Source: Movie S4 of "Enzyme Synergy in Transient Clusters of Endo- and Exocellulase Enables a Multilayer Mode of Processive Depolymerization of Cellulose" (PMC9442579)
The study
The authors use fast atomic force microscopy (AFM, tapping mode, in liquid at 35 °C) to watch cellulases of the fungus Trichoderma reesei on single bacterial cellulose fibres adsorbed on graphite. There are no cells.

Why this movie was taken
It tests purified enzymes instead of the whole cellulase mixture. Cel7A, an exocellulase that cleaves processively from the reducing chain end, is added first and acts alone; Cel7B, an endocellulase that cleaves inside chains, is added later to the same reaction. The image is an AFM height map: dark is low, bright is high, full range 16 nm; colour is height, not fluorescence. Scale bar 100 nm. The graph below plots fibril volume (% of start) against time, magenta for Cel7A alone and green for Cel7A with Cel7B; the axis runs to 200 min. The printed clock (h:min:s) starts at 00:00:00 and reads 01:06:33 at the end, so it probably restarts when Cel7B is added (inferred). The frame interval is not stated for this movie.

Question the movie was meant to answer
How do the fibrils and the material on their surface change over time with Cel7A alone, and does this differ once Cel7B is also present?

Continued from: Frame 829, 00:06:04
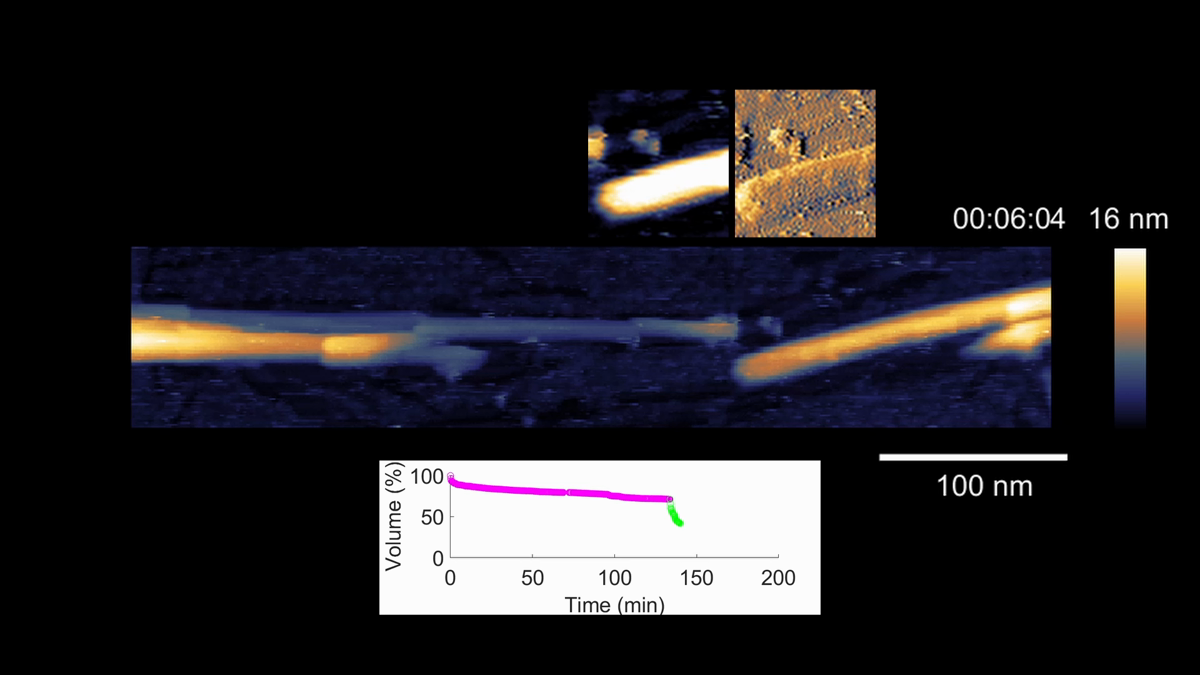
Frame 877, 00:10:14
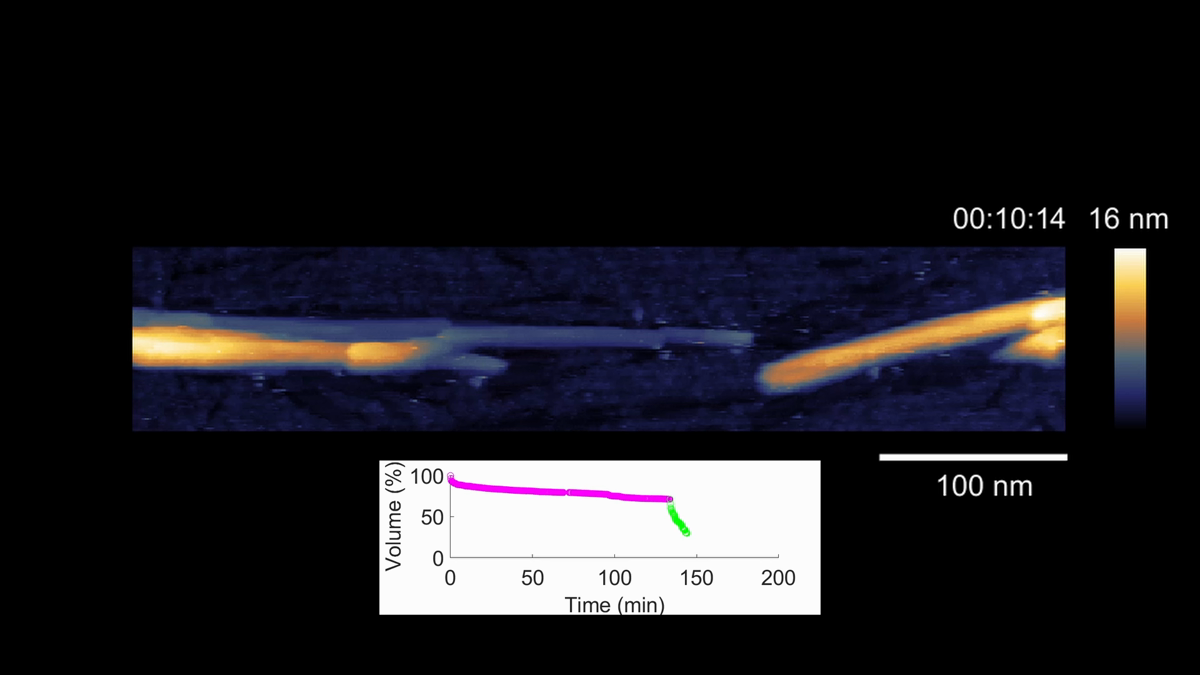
Cel7A and Cel7B are now stripping the top layer off the bridging fibril without shortening it much. The raised stretch behind its new end is still high at 06:16, is partly lowered by 06:54 and is level with the fibril beneath by 07:44, a loss of a few nanometres in height. The end itself retreats only about 5 nm by 10:14. Probably Cel7B cut chains in this exposed upper layer and Cel7A ran along them, leaving a better-packed layer below.

The cluster in the gap largely disappears within 12 s, so it was loosely held enzyme or leftover cellulose. Small bumps keep coming and going along the fibril, and most are gone from its end by 10:14.

The left low shelf narrows to a thin tongue, losing its frayed side. Plotted volume falls from about 42% to 30%, a pace close to that before 04:48, so digestion has not stalled. The raised block and opposite blunt end still largely hold, so the plot continues to outrun the visible loss.

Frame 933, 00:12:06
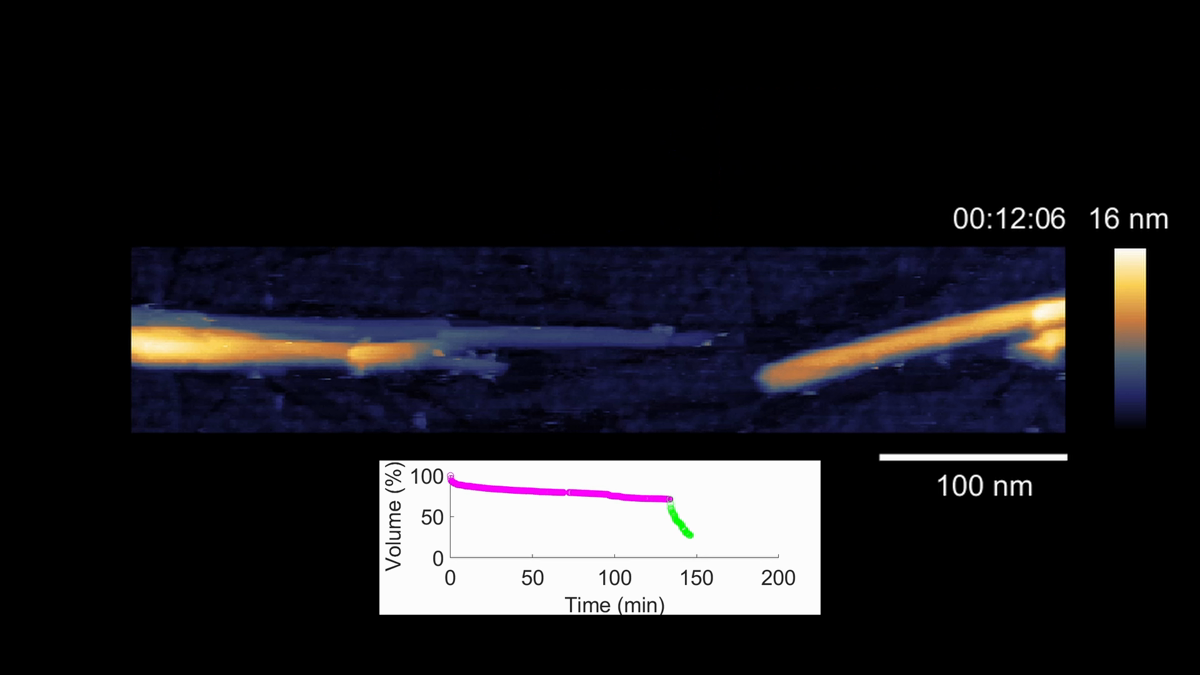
Cel7A and Cel7B have now removed the tip of the bridging fibril in a burst, ending the stable phase of its free end. Small bumps line one edge of the outermost stretch by 10:39 and spread along it and over the end by 11:04, while the stretch beneath starts to lower. By 11:16 the continuous end has drawn back about 20 nm, leaving isolated bumps on the graphite ahead; these are gone by 11:29, and what remains behind them is lower than before.

The bumps crowd in before the loss and disappear with the substrate, as at the branch arm. That makes enzyme gathering on Cel7B-made ends more likely, although frayed cellulose fits too. About 20 nm in 12 s is within Cel7A's known speed, so the slow step was probably making enough starting points.

The end then holds until 12:06, with new bumps at its tip and at the step behind. Plotted volume falls only from about 30% to 27–28%. Bumps also roughen the left block's tip, but the block and opposite blunt end keep their length.

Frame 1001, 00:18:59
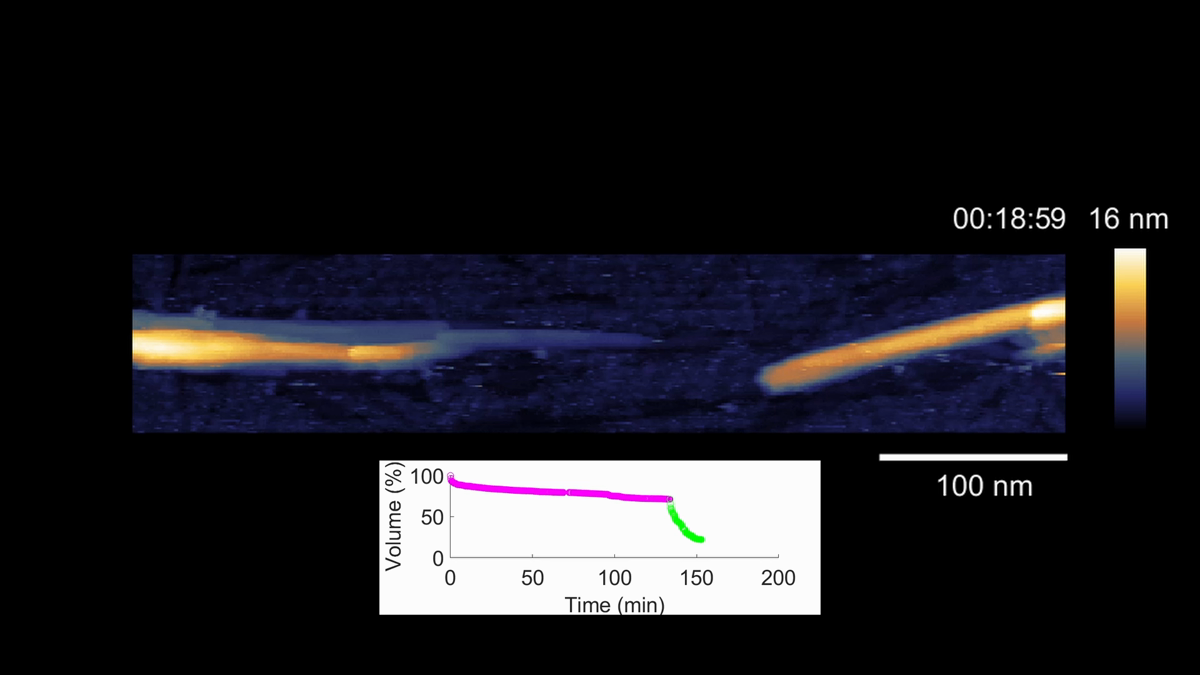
Cel7A and Cel7B are running out of easily reached cellulose, so loss slows although several weak spots still give way. Plotted volume falls from about 27–28% to 22%, mostly before 16:42, then nearly flattens.

The bridging fibril loses its bump-lined outer 20 nm or so by 12:56, its end holds until 15:27, then it draws back roughly 10 nm more as its outer stretch thins. The left low tongue persists until 14:12. By 15:27 only a cluster of bumps marks its place, and that is gone by 16:42. This repeats the pause-then-burst pattern, probably because Cel7B cuts must build up before many Cel7A molecules can run. The bumps could still be enzyme or cellulose remnants.

The thick bundles are not exempt: the side lobe on the opposite fibril shrinks, with bumps at its front, and drops several nanometres by 18:59, while the left block narrows at its tip. The opposite blunt end and its shaft hold, so tightly packed, smooth surfaces probably offer Cel7B few places to cut.

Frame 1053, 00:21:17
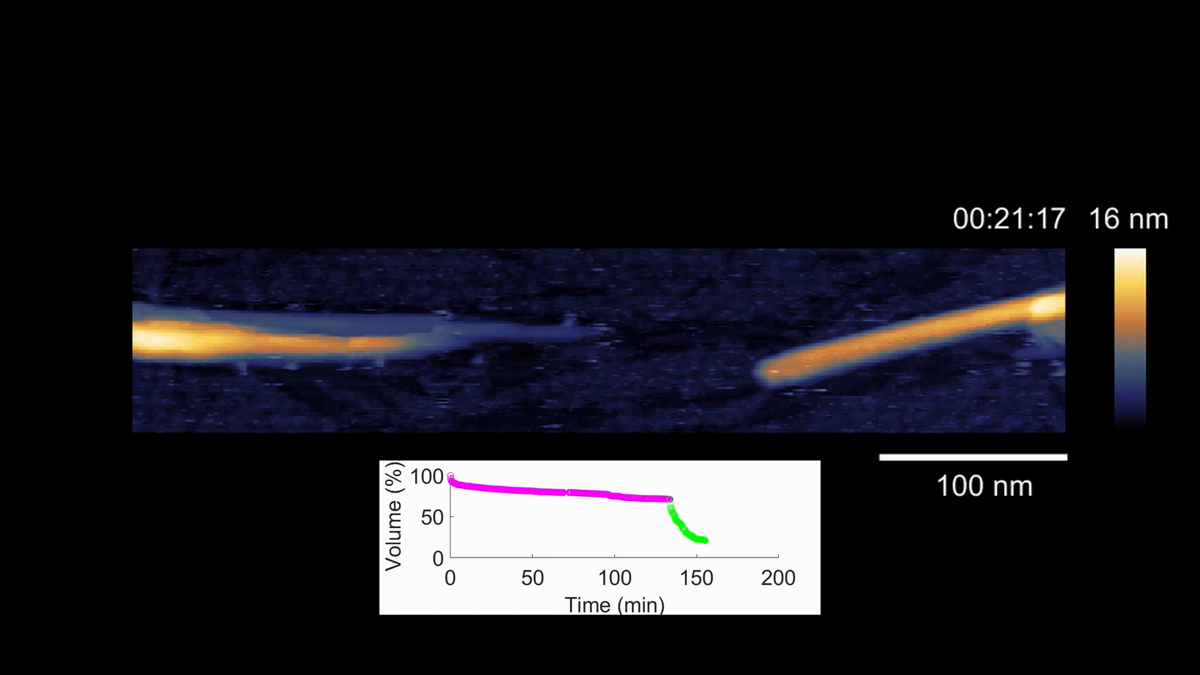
Cel7A and Cel7B again remove the bridging fibril's tip in a burst, and the authors' magnified inset follows it. One small bump sits at the tip at 19:12. By 19:24 a cluster covers the last 15–20 nm, and by 19:37 it has broken up, with bumps further back along the fibril and isolated ones ahead. By 19:49 the end has drawn back roughly 10 nm and few bumps remain. The cluster stands higher than the fibril it sits on, so flat leftover cellulose alone cannot explain it. Gathered enzyme is more likely, perhaps with lifted, frayed chains. Probably Cel7B cuts let several Cel7A molecules run together.

The end retreats roughly another 10 nm by 21:17, with new bumps on it. The left raised block loses its raised top between 19:49 and 20:39: it drops 1 to 2 nm along its whole length, until it is level with the bundle behind it, and its tip draws back several nanometres. So the two enzymes can strip a layer from a thick, packed bundle, not only from thin ends. The opposite fibril's side lobe, roughened by bumps at 19:37, also loses several nanometres after 20:14. A bump beside the opposite blunt end comes and goes without moving it, so contact alone is not enough. Plotted volume slips only about 1%.

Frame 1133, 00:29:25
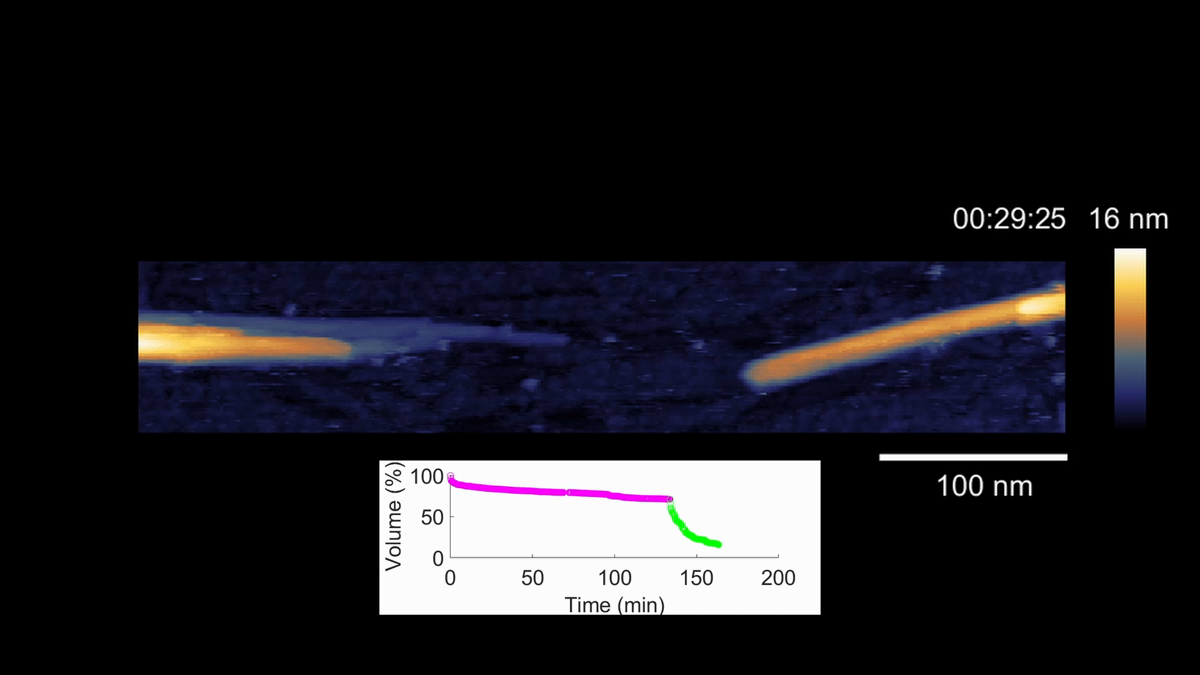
Cel7A and Cel7B have now breached the left raised block, 22 min after Cel7B was added, in two sudden losses separated by a pause. At 22:32 a cluster of bumps stands on the block's inner edge, a seam roughly 30 nm behind its tip. By 22:45 the cluster is gone and the stretch beyond the seam has dropped nearly 3 nm, while the bundle behind keeps its height. The lowered piece then persists for about six minutes, carries small bumps at 28:10, and is stripped to the shelf beneath between 28:47 and 29:25, mostly within 13 s.

The sharp stop suggests a defect or a layer edge at the seam. Probably Cel7B cut chains there and several Cel7A molecules cleared the freed outer segment together; about 30 nm in 13 s fits known Cel7A speeds, but the direction of its runs cannot be read, and a loosened layer could also have detached. So the packed bundle was protected only until a weak point opened.

The bridging fibril loses another 10–15 nm by 21:29, then holds. The opposite side lobe has nearly vanished by 29:25, but the blunt end beside the gap still resists. Plotted volume falls from about 21% to 16%.

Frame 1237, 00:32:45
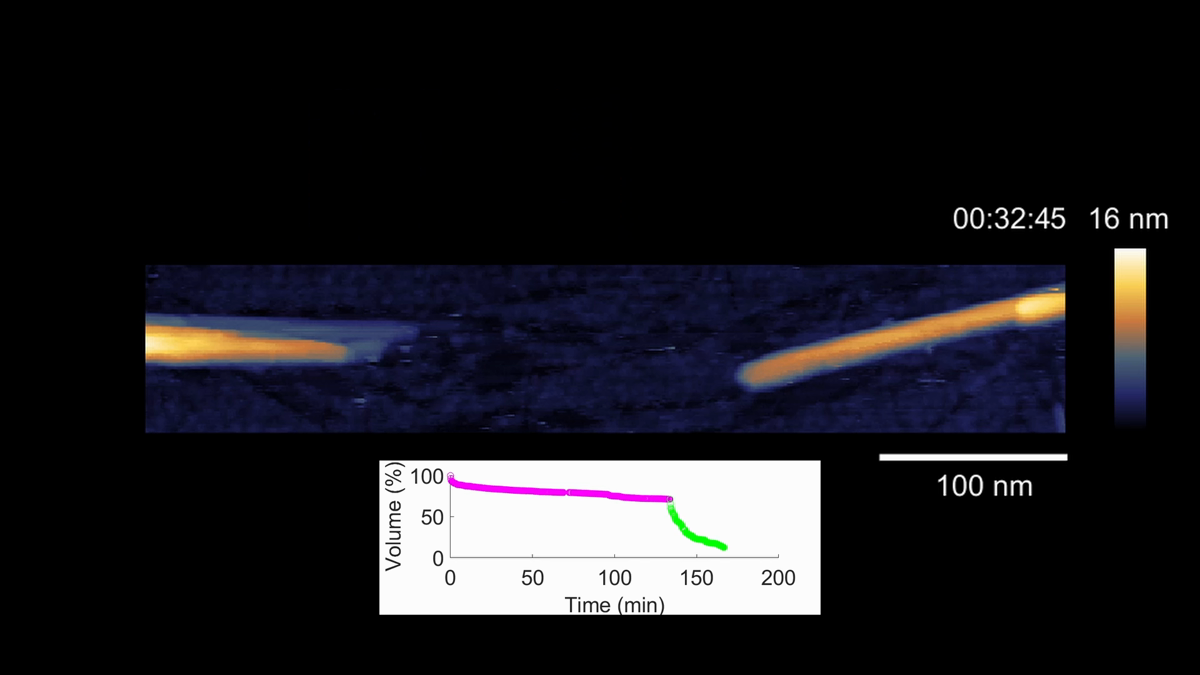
Cel7A and Cel7B have now removed most of the remaining free length of the bridging fibril, in two bursts separated by a pause. Its outer stretch thins first and carries small bumps at 29:50. By 30:15 the end has drawn back roughly 40 nm, leaving isolated bumps ahead that are gone by 31:30. The new end then holds until 31:43, and by 32:08 another 35 nm or so is lost.

Two distinct bumps appear at 31:30 on the fibril's side, well behind its tip, and this is about where the new end forms at 32:08. Probably Cel7B opened chains there and Cel7A cleared the freed stretch, although a piece could have detached. A cluster crowds the new end, then vanishes by 32:45 without further retreat, so gathering does not always bring immediate loss.

The left bundle's flank shoulder also lowers after bumps line it at 30:15. Its tip and the opposite blunt end hold. Plotted volume falls from about 16% to 12–13%.

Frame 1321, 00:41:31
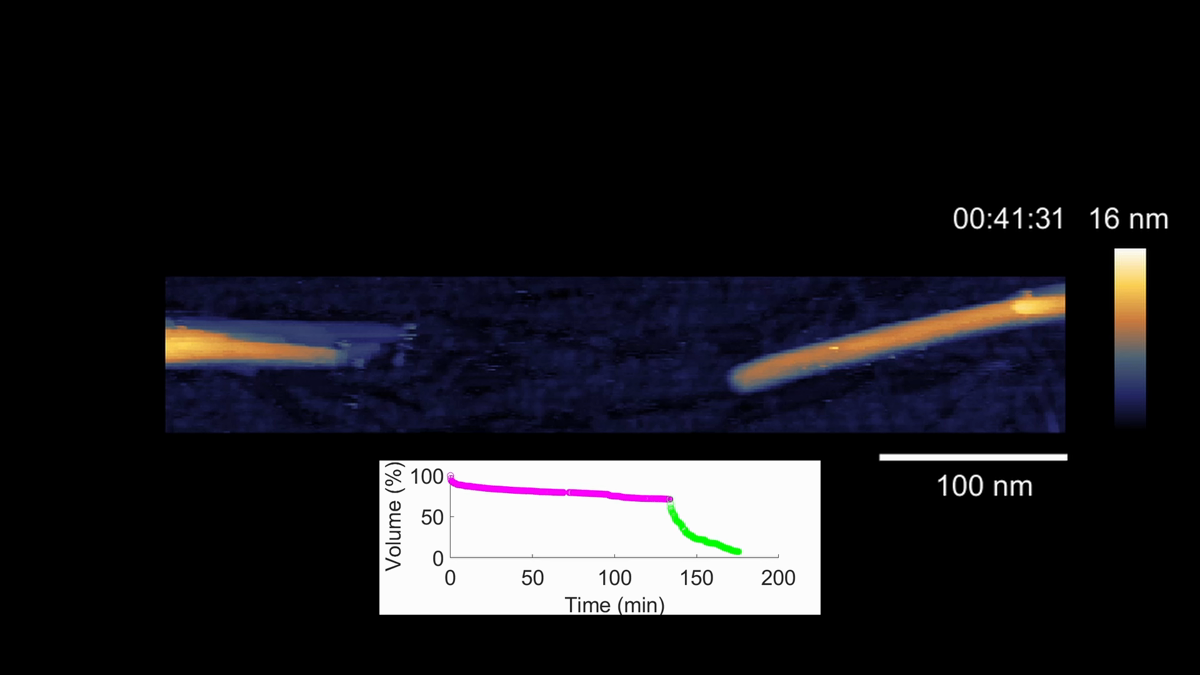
Cel7A and Cel7B are back to slow thinning: no burst appears in these nearly nine minutes. The low layer along the left bundle's flank sinks by about 1 nm while keeping most of its length. The raised block narrows at its tip but barely shortens, although the shelf in front of it lowers in the last few minutes. The opposite fibril's shaft, almost unchanged for the previous quarter of an hour, has also started to lower, by roughly 0.5–1 nm from about 36 min. The enzymes are probably removing chains here and there along exposed surfaces, without opening a weak point from which a whole stretch can be cleared.

Small bumps gather ahead of the low layer at 34:25 without prompt retreat, and at 41:31 they again crowd its tip and the step in front of the block. Others appear on the opposite fibril at 37:08–37:45 and are gone by 38:48. Its blunt end stays in place, and the slight lowering is spread along the shaft rather than confined to the bump sites. If the bumps are enzyme, being there does not by itself shorten a fibril; accessible chains are also needed.

Plotted volume falls from about 12–13% to 7–8%, although both bundles still stand high. Cropping of the left bundle may add to that drop, and the plot probably does not count all the cellulose in view.

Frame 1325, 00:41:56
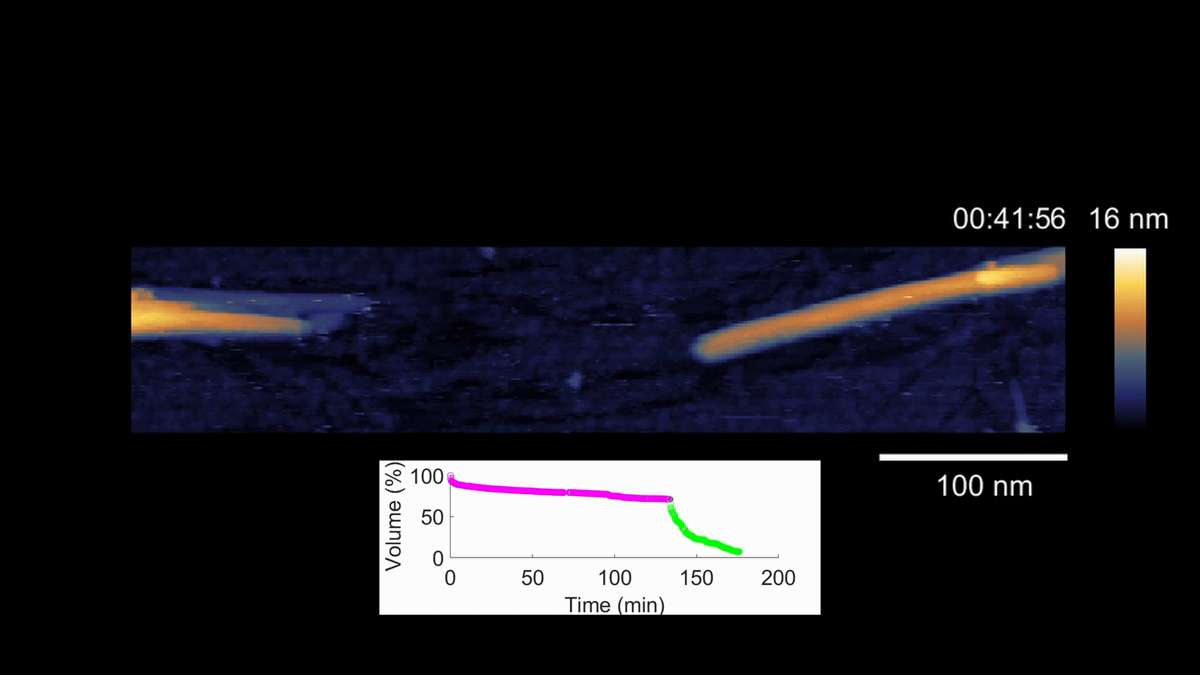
Cel7A and Cel7B barely change the remaining cellulose in these 25 s, so the slow phase continues. Once field drift is allowed for, the left raised block, the opposite blunt end and that fibril's shaft keep their positions and height, and plotted volume stays near 7%.

The clearest change is beside the left block. The bumps crowding the step in front of it are mostly gone, leaving a smoother low shelf, and the low layer's tip carries fewer bumps and may have drawn back by about 5 nm, close to the frame-to-frame uncertainty. These bumps were therefore loosely held enzyme or frayed cellulose, and their departure brought no large loss this time.

Drift also brings into view the far end of a raised segment lying on the opposite fibril, and a thin, low strand on the graphite that was only partly in view before. Neither is a new product of digestion. A small particle in the gap could be enzyme or a cellulose fragment.

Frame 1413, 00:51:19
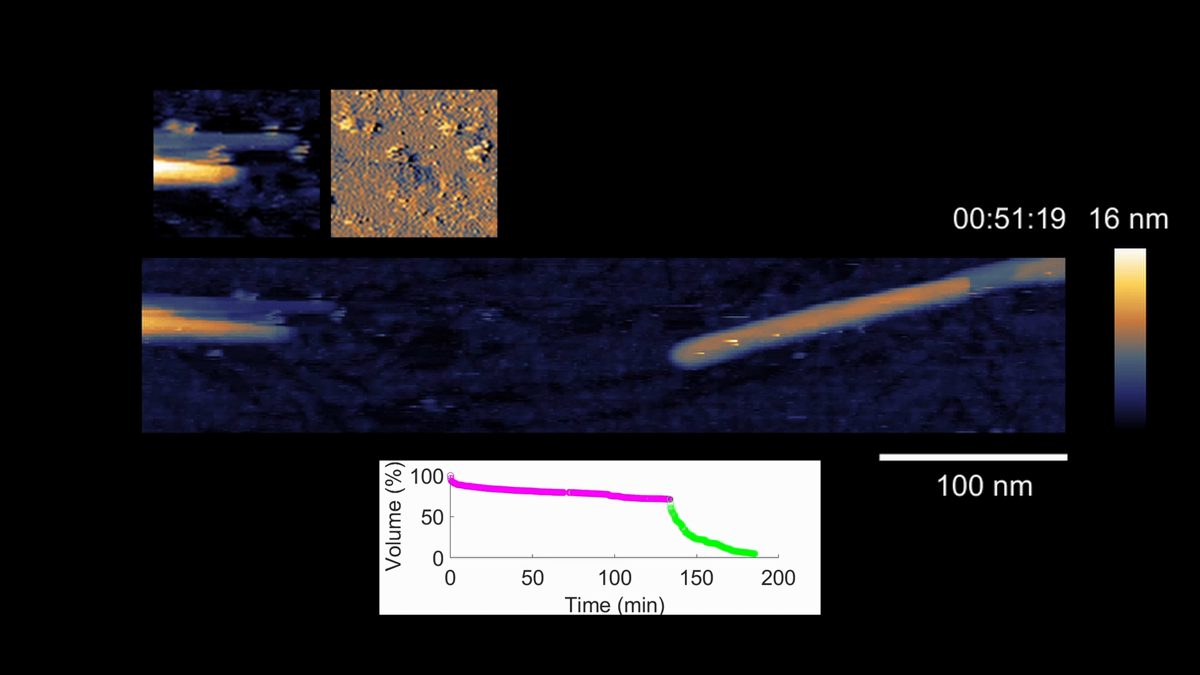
Cel7A and Cel7B have now breached the opposite fibril, not at its blunt end but far along its shaft, where a raised segment lay on top. That segment's far end draws back from 45:04, and by 48:11 about 35 nm of the upper layer is gone, leaving a much lower but continuous layer and a new step in the shaft. The step then holds. Cel7B probably opened chains where the layers overlapped and Cel7A stripped the exposed one; detachment of a piece is possible, and the far side is partly cropped. The rest of the shaft thins more evenly, losing about 1 nm.

Beside the left block, the low shelf thins over several minutes, nearly vanishing by 48:11, while the low layer next to it draws back only slightly and sinks by about 1 nm. Bumps gather at its tip and along the block's seam by 49:39 and remain at 51:19, where the authors' inset magnifies them; gathered enzyme or frayed chains both fit.

Plotted volume falls only from about 7% to 5%. The block tip and the opposite blunt end keep their positions, but the fibril just behind that end is also lower, so it resists shortening rather than all attack.

